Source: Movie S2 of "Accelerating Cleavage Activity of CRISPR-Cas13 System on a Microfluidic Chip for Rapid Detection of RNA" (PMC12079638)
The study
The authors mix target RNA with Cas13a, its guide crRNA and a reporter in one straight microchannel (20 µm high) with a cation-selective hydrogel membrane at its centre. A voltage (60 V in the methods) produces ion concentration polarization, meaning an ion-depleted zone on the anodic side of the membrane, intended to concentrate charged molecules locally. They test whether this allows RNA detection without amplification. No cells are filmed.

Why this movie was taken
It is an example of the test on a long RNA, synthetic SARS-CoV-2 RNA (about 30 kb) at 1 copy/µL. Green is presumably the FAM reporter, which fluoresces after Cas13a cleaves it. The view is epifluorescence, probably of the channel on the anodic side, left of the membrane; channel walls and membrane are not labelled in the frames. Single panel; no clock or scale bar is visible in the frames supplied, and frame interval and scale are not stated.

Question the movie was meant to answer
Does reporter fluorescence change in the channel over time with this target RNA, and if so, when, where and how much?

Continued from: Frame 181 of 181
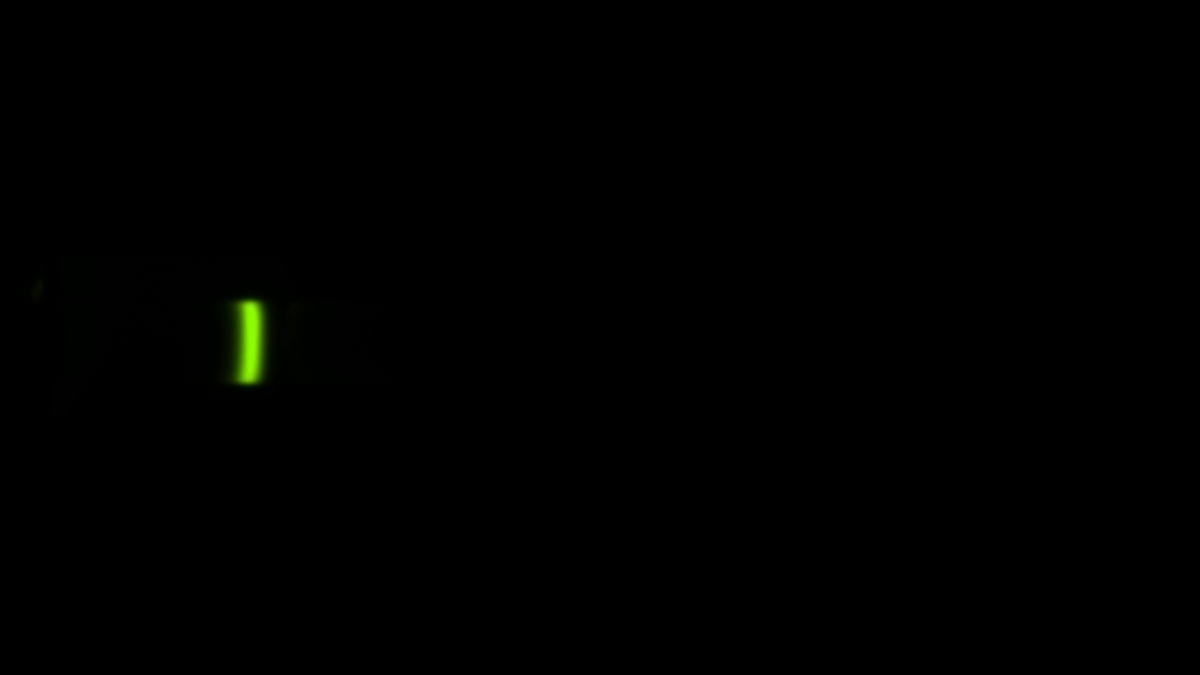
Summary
In this cell-free sensor, target RNA should switch on Cas13a, which then cuts the FAM reporter. At the depletion edge, flow toward the membrane and electrophoretic repulsion away from it probably balance, trapping charged molecules.

A barely visible band moves away from the presumed membrane from about frame 5 and brightens abruptly around frames 24-36, brightest at the side walls. Through about frame 93 it gathers into a compact, nearly straight plug; its peaks brighten, but its total signal peaks near frame 44, dips until about 77 and then recovers, so this is mostly repacking. From about frame 99 to 150 the plug brightens strongly from wall to wall at nearly constant width, so it holds more fluorescent FAM. The core then reaches the display limit while the total keeps rising slowly, apart from a dip of about nine percent during the fast return.

The plug moves away from the presumed membrane until frame 47, returns until 100, moves outward until 162, returns quickly until 172, then moves outward to the end. The fast return was stage repositioning: fixed chip features travel with the plug, then stand still from frame 172 while it advances. The slower return is probably the same, since the walls start drifting sideways when it begins and stop when it ends; in the companion 10 copies/µL movie a fixed feature also travels during a similar return. The front therefore probably advances throughout, slowing from about a quarter of a channel width per frame early to about a twentieth at the end.

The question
Yes, FAM fluorescence changes. It appears sharply around frames 24-36, changes little in total until about 99, then rises clearly to about 150 (frame 131 shows it well under way) and more slowly to the end. The rise is confined to the plug, apart from a tail of about one percent on its membrane side. Compared at the same place in the view, the plug's total displayed signal is about fourfold higher at frame 143 than at frame 36, and its mid-channel peak about ninefold, partly through tighter packing. Later gains are underestimated because the core is clipped, and elapsed time is unknown.

The movie answers when and where clearly, in frame numbers, and how much only as displayed brightness. It does not show that target RNA caused the rise, because stacking of partly quenched reporter could contribute and no no-target control is shown. In the same study's separate miRNA test, a negative control reportedly gave only a weak signal, which favours cleavage but was not this target.

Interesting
1. The late gain is even from wall to wall, without visible hot spots, although very few targets should be present. Mixing and diffusion may spread cleaved FAM, or the signal may be target-independent. Confidence: high for the pattern, low for the cause. Test: repeat channels with no target, and with catalytically dead Cas13a.

2. The plug leaves only a tail of about one percent of its brightness, so fluorescent products seem to stay almost wholly trapped, although cutting should change their size and charge. The FAM fragment may keep enough mobility to stay focused, or the signal may be intact reporter. Confidence: moderate for retention, low for identity. Test: compare pre-cleaved and nuclease-resistant reporters under the same voltage.

3. The plug loses its early bend before its strongest brightening: the wall ends lie nearest the membrane at frame 36, the band is straight by about frame 93-100, and mid-channel is slightly nearest by frame 131. The 10 copies/µL movie also straightens before its strongest signal. In related devices a low-mobility protein forms wall protrusions while short DNA forms an even band [PMC5739909], so the trapped mixture, as well as the flow, may have changed. Confidence: high for the straightening, moderate for the slight reversal, low for the cause. Test: track neutral beads alongside labelled Cas13a, RNA and reporter.

